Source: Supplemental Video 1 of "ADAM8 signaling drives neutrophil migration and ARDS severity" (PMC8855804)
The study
The authors ask what the membrane-anchored metalloproteinase-disintegrin ADAM8 does in neutrophils during inflammation, using living mice, isolated cells, mouse lung injury and pneumonia models, and patient lung fluid.

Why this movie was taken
It compares leukocytes in the inflamed cremaster muscle, a standard model for leukocyte-endothelium interactions, with and without Adam8. Male mice received TNF-α by intrascrotal injection (500 ng in the methods). The legend says the sequences were taken 2.5 h after injection; the methods say the injection was 2 h before visualization. After a title card, two labelled panels are shown side by side: Adam8+/+ (left) and Adam8-/- (right). This is transillumination intravital microscopy in greyscale, with no fluorescent marker described; the paper analysed venules in this muscle. The sequences are called representative. No clock is visible in the frames supplied, and frame interval and playback speed are not stated; many frames are repeats. Scale bar 25 µm.

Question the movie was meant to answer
How do leukocytes behave in and around vessels of the TNF-α-treated cremaster muscle, and does this differ between the two genotypes?

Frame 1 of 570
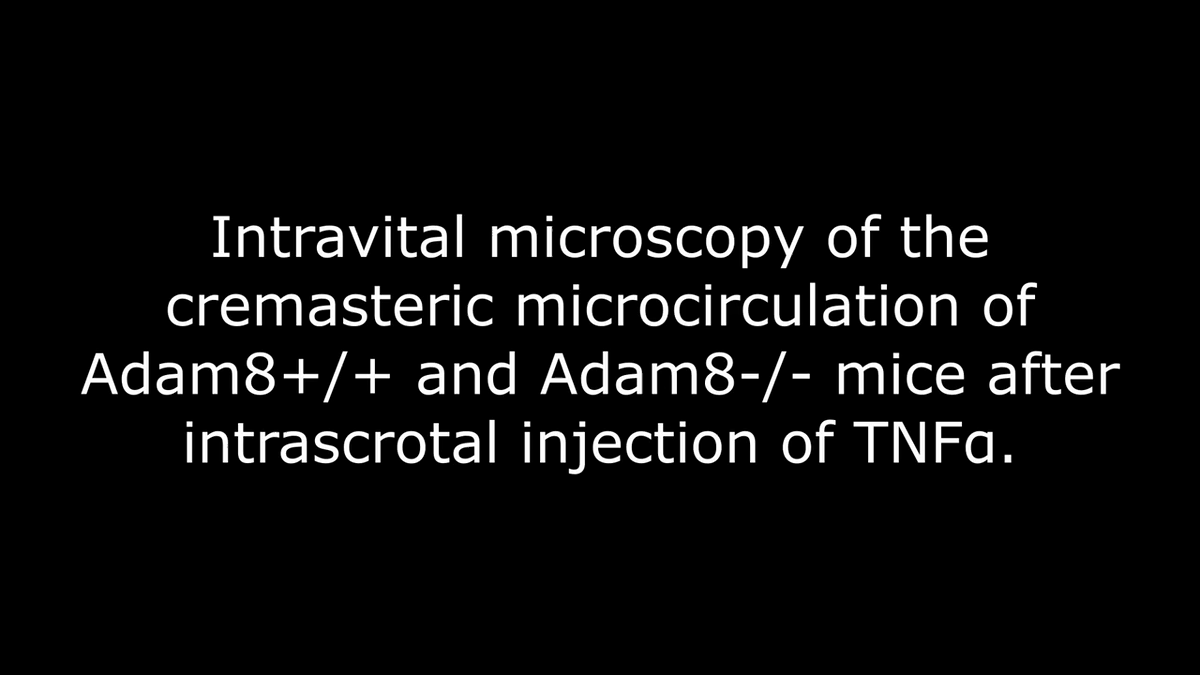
The system is the microcirculation of the mouse cremaster, a muscle thin enough to transilluminate in the living animal. Blood drains from capillaries into postcapillary venules, where most leukocytes leave the circulation. From other work, TNF-α makes venular endothelium display P- and E-selectin within a few hours, along with more ICAM-1 and presented chemokines. Neutrophils, the main early responders, tether and roll slowly on selectins. Chemokine and selectin signals then activate their β2 integrins LFA-1 and Mac-1, so that they arrest, crawl, cross the endothelium, pericytes and basement membrane, and migrate into the muscle.

ADAM8 is a membrane-anchored protease that can cleave surface proteins, and its disintegrin domain may engage integrins. Losing it could therefore alter rolling, arrest, crawling or exit, and the comparison of Adam8+/+ with Adam8-/- mice probes where. If the knockout is global, endothelial ADAM8 would be missing too, so a difference would not by itself be assigned to the neutrophil.

By the time of recording, about 2 to 2.5 h after TNF-α, the endothelium is probably well activated and recruitment under way. This frame is only a title naming the tissue, genotypes and stimulus; it shows no vessel or leukocyte, so neither animal's state can be judged yet.

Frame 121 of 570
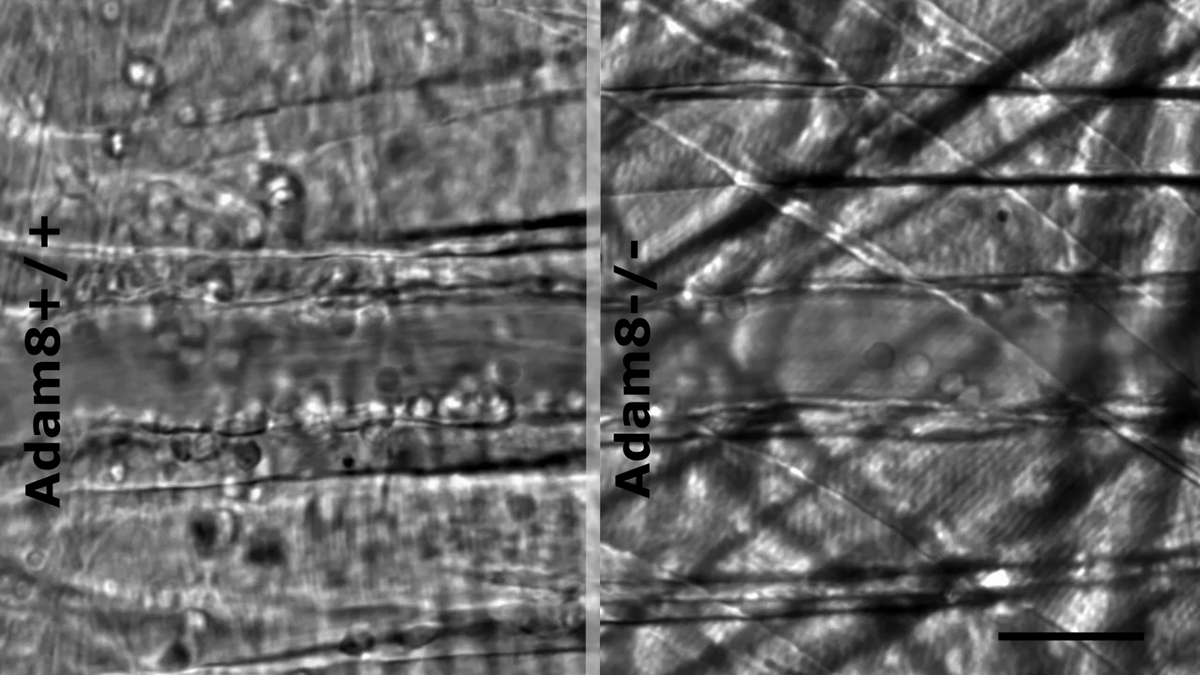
The Adam8+/+ venule is already well into recruitment: rounded leukocytes crowd one wall of its lumen in a nearly continuous row, while streaked blood fills the centre. The sharp outlines of these cells against the smeared blood suggest that selectin and integrin bonds hold them against the flow, but a single view cannot separate slow rolling from firm arrest. More rounded cells lie just outside both walls and farther into the muscle. Many are probably neutrophils that have already crossed, although resident mast cells or macrophages could account for some.

The Adam8-/- venule, of similar width (about 20 µm), shows only a handful of rounded cells inside, several near one wall, and few recognisable cells in the surrounding tissue. This fits weaker capture, adhesion or exit without ADAM8. However, muscle fibres cross this vessel and may hide cells, and differences in flow or circulating leukocyte number could contribute. It is one vessel per genotype, with no movement yet to judge.

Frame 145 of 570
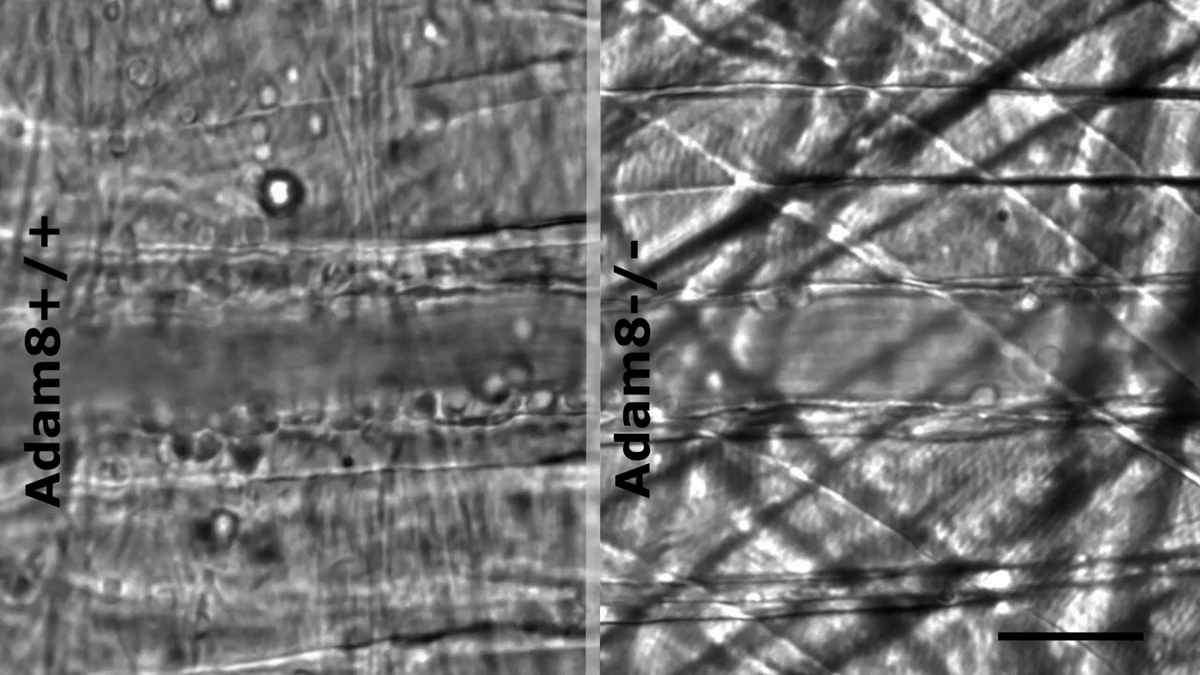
The row of leukocytes along one wall of the Adam8+/+ venule is mostly firmly arrested. Several of its cells keep nearly the same places and spacing, as β2 integrins gripping endothelial ICAM-1 would produce. Cells lying just inward of the row behave differently: two advance about 3 to 5 µm along the vessel, and another travels farther past arrested neighbours, all in the same direction. These are probably rolling slowly, perhaps partly over cells that are already attached. The late change from bright to ring-like cells is refocusing, so it shows neither activation nor exit.

In the Adam8-/- venule, the small group near the wall breaks up. One of its cells stays on the wall and shifts only about 2 µm, while others move on, one of them probably more than 20 µm. Slow and fast contacts therefore coexist without ADAM8, as expected if each cell holds a different number of selectin and integrin bonds. Capture still seems to occur, but this vessel gathers no row. I see no cell crossing either vessel wall.

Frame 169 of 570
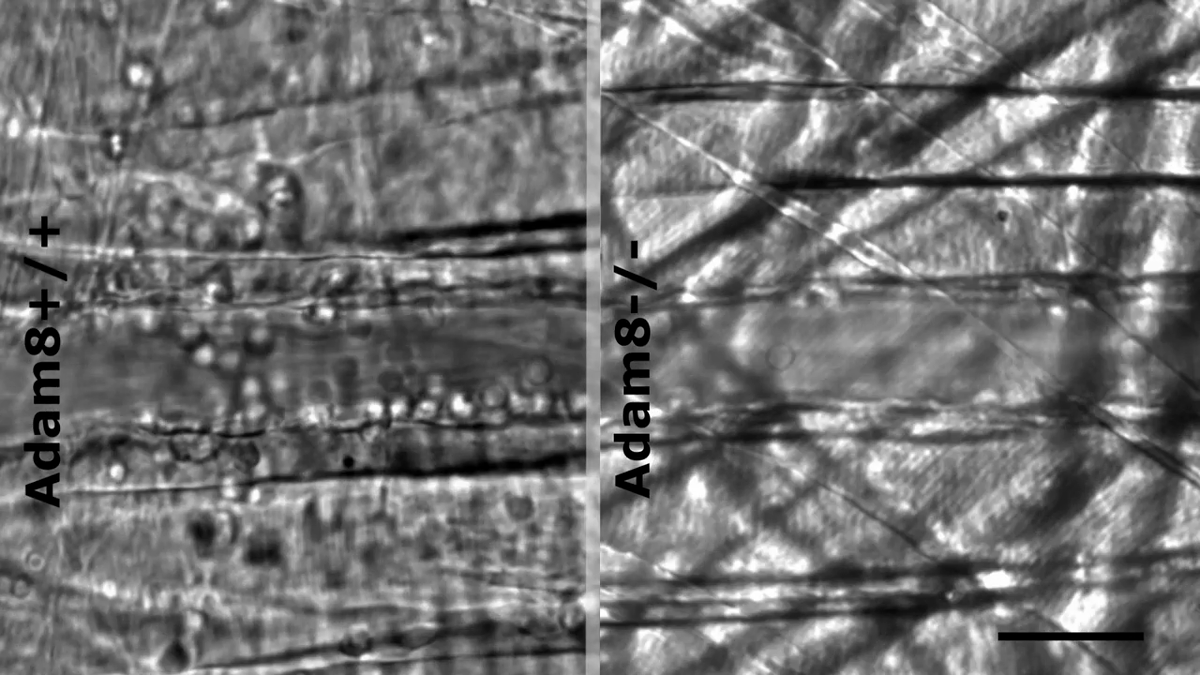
The Adam8+/+ venule keeps most of its leukocytes firmly arrested. The row along one wall persists through a refocus, and once the image is steady its cells hold almost the same places and spacing. One cell just inward of the row keeps travelling, by several micrometres, past these arrested cells, so slow rolling goes on beside arrest. The new focal plane also reveals rounded cells scattered across the width of the lumen, and several of these stay put, so leukocytes are probably adhering around more of the vessel's circumference than the first plane showed. Such spread would fit endothelium activated all round by TNF-α. Rounded cells just outside the wall also persist. The apparent extra cells farther into the muscle come from the focus change and are not evidence of new emigration.

The Adam8-/- venule still builds up no row, although its leukocytes remain bound. One cell on the wall shifts less than 1 µm, those along the opposite wall move about 5 µm, and another arrives over the lumen from upstream after more than 15 µm of travel, all in one direction. This range of speeds favours rolling with varied bond strength over brief contact alone. I see no crossing in either vessel.

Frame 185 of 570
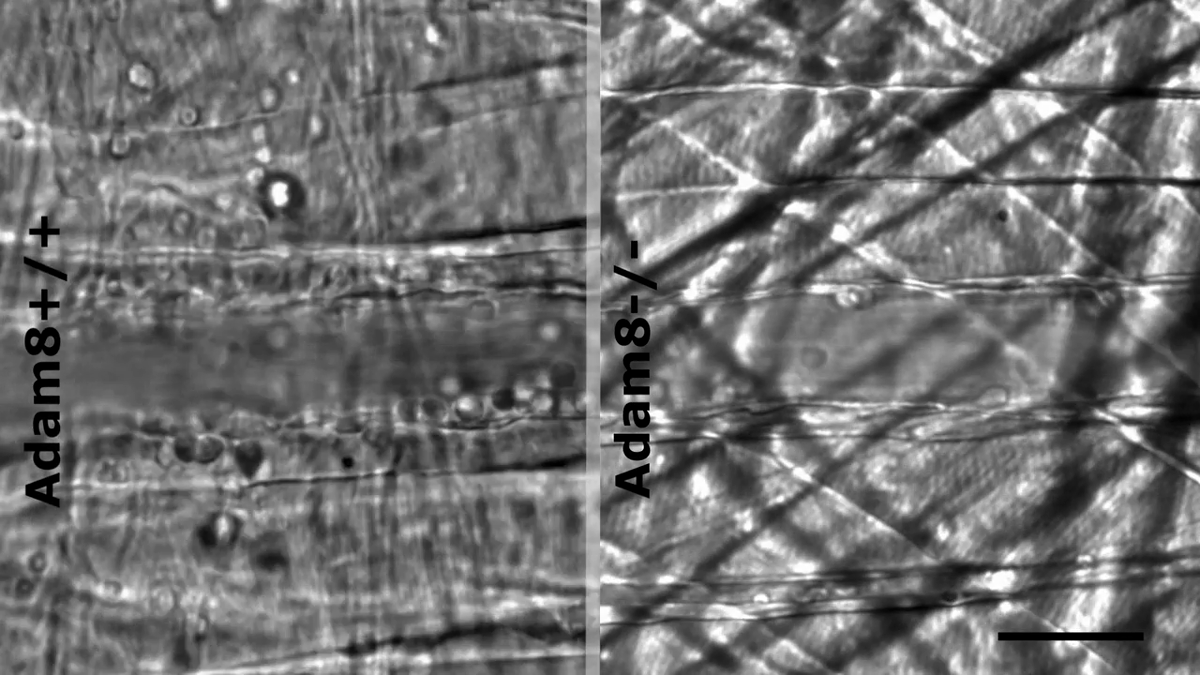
The Adam8+/+ venule still holds most of its leukocytes in firm arrest. Cells against the wall keep nearly the same order and spacing through repeated refocusing, as expected if β2 integrins grip endothelial ICAM-1, while a few lying inward of them edge about 2 µm or more along the vessel. Many cells that seemed to lie across the lumen fade in the last focal plane, supporting the idea that they adhere to the vessel face above or below it. Rounded cells outside the walls become sharper and several persist, one with a dark, pointed outline. They may be emigrated leukocytes, but focus, not new exit, explains why more are visible.

In the Adam8-/- venule, one rounded cell over the lumen and a pair at a wall each shift about 5 µm in the same direction while nearby tissue stays put, and a cell at the opposite wall moves only about 1 µm. Shared direction and unequal speed favour slow rolling over crawling. Contact can therefore last without ADAM8, even though few cells accumulate. I see no crossing in either vessel.

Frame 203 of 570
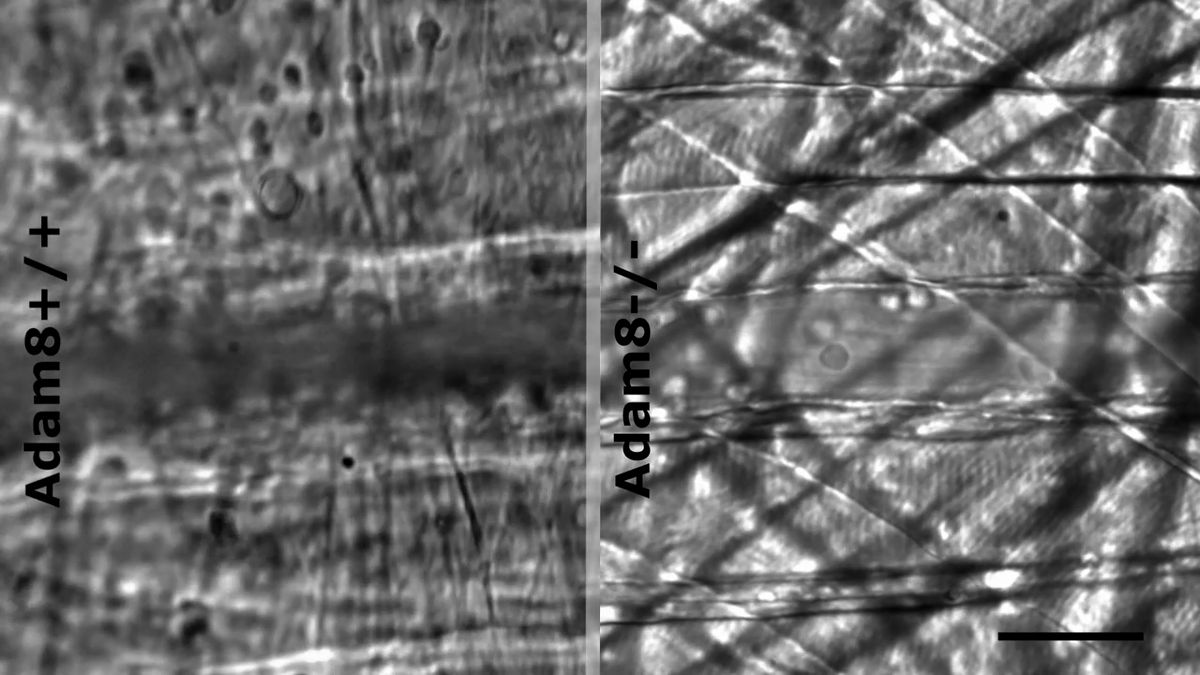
The Adam8-/- venule lets leukocytes bind while moving at very different speeds. A round cell lying over the lumen shifts steadily, by about 2 to 3 µm along the vessel, while the surrounding muscle stays put. The pair at a nearby wall moves about 6 µm the same way, a smaller-looking cell crosses the lumen faster than either, and one at the opposite wall advances less than 1 µm. Gradual movement in one direction by rounded cells favours slow rolling. In other work, rolling slows when selectin signals partly activate LFA-1 so that it binds ICAM-1 (PMC9025114). Crawling is not excluded for the slowest cell, because flow direction and true speed are unknown. Contact therefore lasts without ADAM8, and what seems weaker here is the build-up of arrested cells.

In the Adam8+/+ venule, the row fades only because focus moves to another depth. Its loss is not detachment, and the dark round cells now clearer in the muscle are not newly emigrated. Adhesion cannot be judged there at this plane, and I see no crossing in either vessel.

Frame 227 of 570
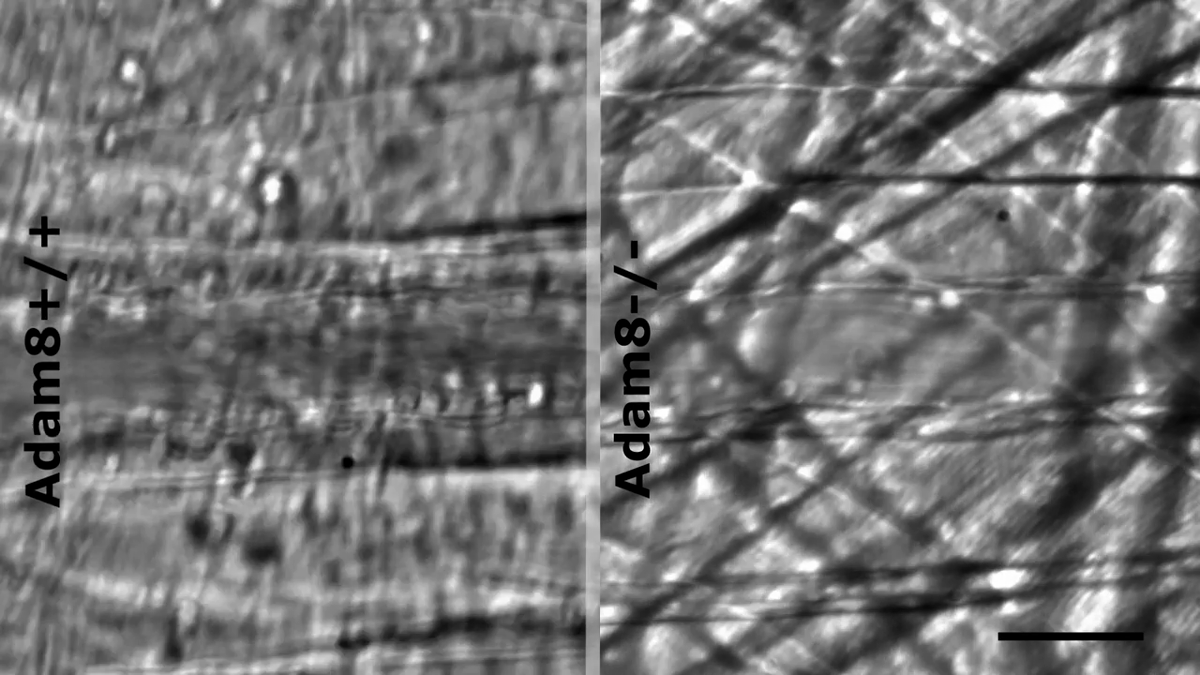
The Adam8+/+ venule never released its arrested leukocytes. As focus returns to their plane, several bright, round cells reappear along the same wall and keep almost the same places and spacing over the last frames, as expected of integrin-held arrest. Rounded and irregular cells also lie between the lumen's edge and a second, outer boundary. They could be leukocytes that have passed the endothelium and are paused in the perivascular space, but pericytes or cells on the curved vessel face are alternatives, and I see none crossing.

In the Adam8-/- venule, leukocytes remain bound but mobile. The pair at the wall travels about 5 µm along the vessel, keeping its spacing, and the cell over the lumen moves about as far the same way. A brighter cell near the opposite wall speeds up and covers more than 10 µm in the second half of the interval, probably as its bonds break faster than new ones form. It passes toward a slower cell on the same wall that shifts only about 1 to 2 µm. The surrounding muscle stays put. Such parallel movement at unequal speeds strengthens rolling. Still no row builds up.

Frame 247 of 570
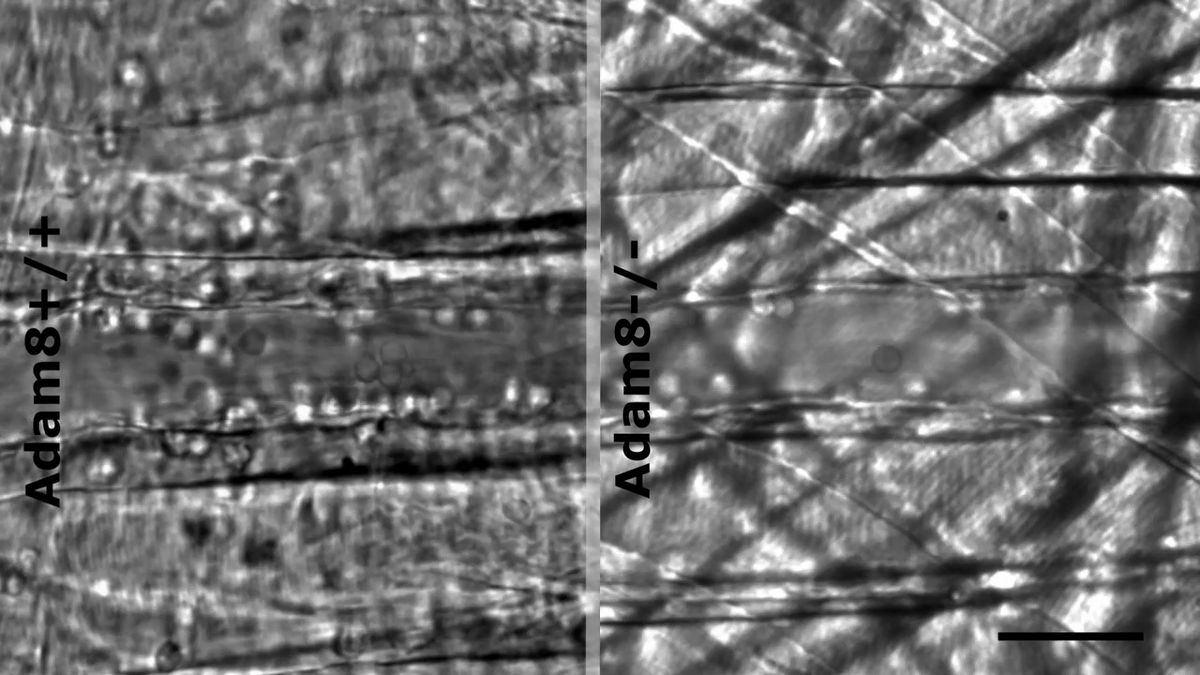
The Adam8+/+ venule keeps many leukocytes arrested, and the cells are now seen to hold more than one face of the vessel. Much of the row keeps its position through repeated refocusing, although one cell near its end closes about 4 µm on a stationary neighbour, so some bound cells still roll or crawl slowly. Over the middle of the lumen, a small cluster seen as dark blurs sharpens into about three ring-like cells in the same place, so they are probably bound to the upper or lower endothelium and held there against flow. Irregular cells just outside the lumen's edge also persist, fitting leukocytes paused beneath or around the endothelium, although I see none crossing.

In the Adam8-/- venule, the cell over the lumen shifts about 4 µm in its earlier direction, and two bright cells along one wall travel about 10 µm the same way. A third on that wall advances only about 1 µm. Most cells therefore roll, at different speeds, and one is close to arrest. Adherent cells remain sparse.

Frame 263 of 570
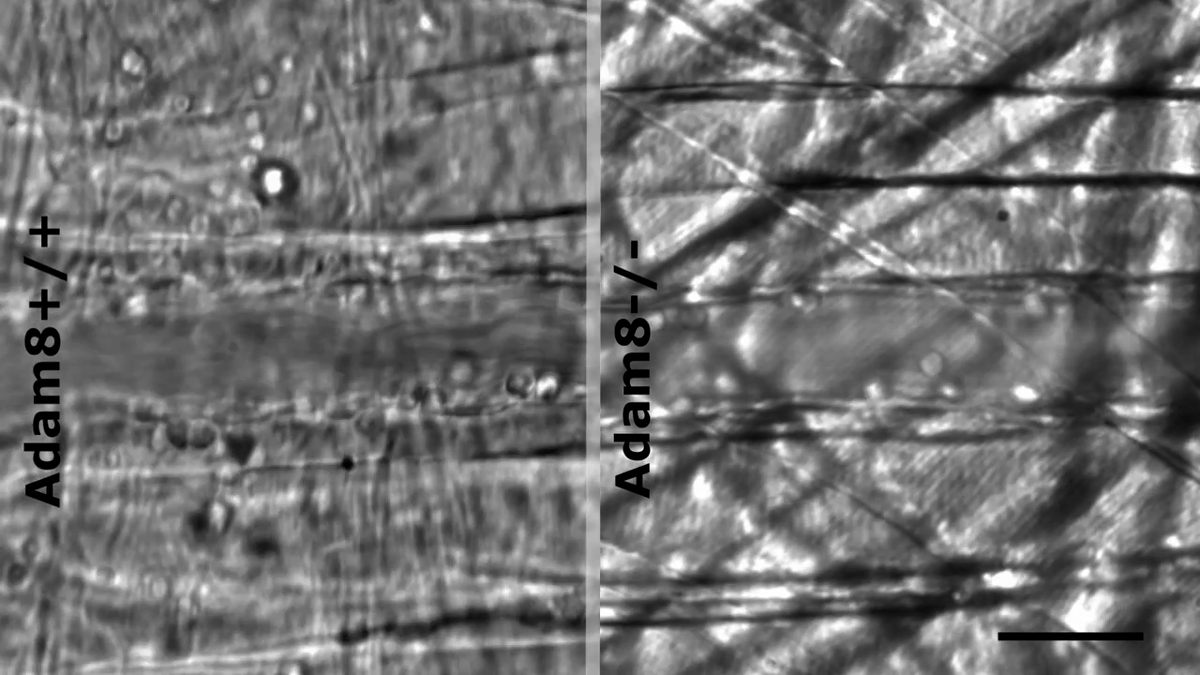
The Adam8-/- venule still lets leukocytes move while bound, and one of them moves unevenly. The cell over the lumen barely advances at first, then speeds up, ending about 8 µm farther in its earlier direction. Two bright cells at a nearby wall move about 5 µm the same way without this surge, so a change in playback rate is unlikely to explain it. Stop-and-go travel fits rolling, probably as trailing selectin bonds break and new ones form ahead, and makes steady crawling less likely. The slowest cell on that wall also loosens: nearly stationary at first, it slides about 2 µm at the end. Near-arrest here is therefore not permanent.

The Adam8+/+ venule keeps its leukocytes more firmly bound. The cluster over the lumen holds its arrangement until it defocuses, and a pair at the end of the row stays within about 1 to 2 µm through the refocus. The rest of the row and the newly sharp round cells in the muscle reflect focal depth, not detachment or exit.

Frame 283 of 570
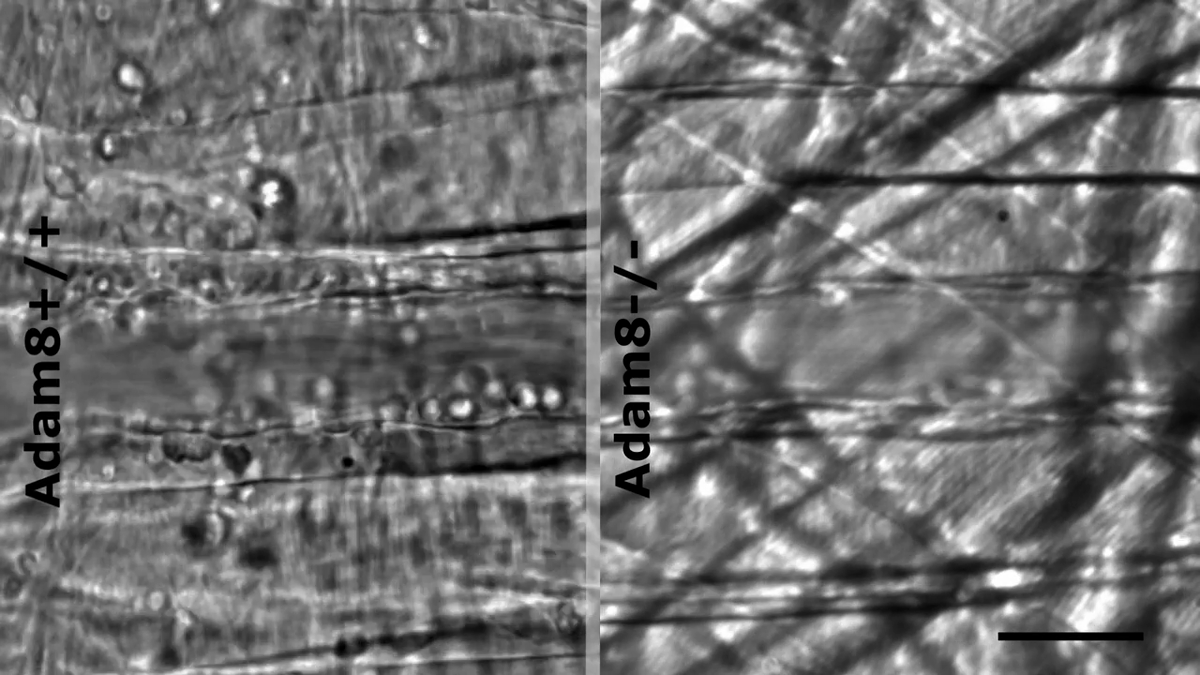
The Adam8+/+ venule keeps its leukocytes bound, though not all are fixed. The pair at the end of the row blurs and returns beside the same stretch of wall, having crept about 1.5 to 2 µm relative to the tissue. More round cells then sharpen beside this pair, inside the lumen. They were already visible as blurs, so they are probably adherent cells at another depth, not new captures. Outside the endothelium, the dark pointed cell and its neighbour keep their places. If they are emigrated neutrophils, they are pausing here, but resident cells remain possible, and I see no crossing.

In the Adam8-/- venule, two leukocytes run out of their slow contacts. The cell that had sped up over the lumen covers about 30 µm, passing beneath a muscle fibre, and the bright, nearly arrested cell at one wall slides more than 10 µm the same way. Both continue along the vessel, so this looks like faster rolling as bonds give way rather than sudden loss into the stream. Two other cells on that wall also advance about 7 to 10 µm, and none joins a dense row.

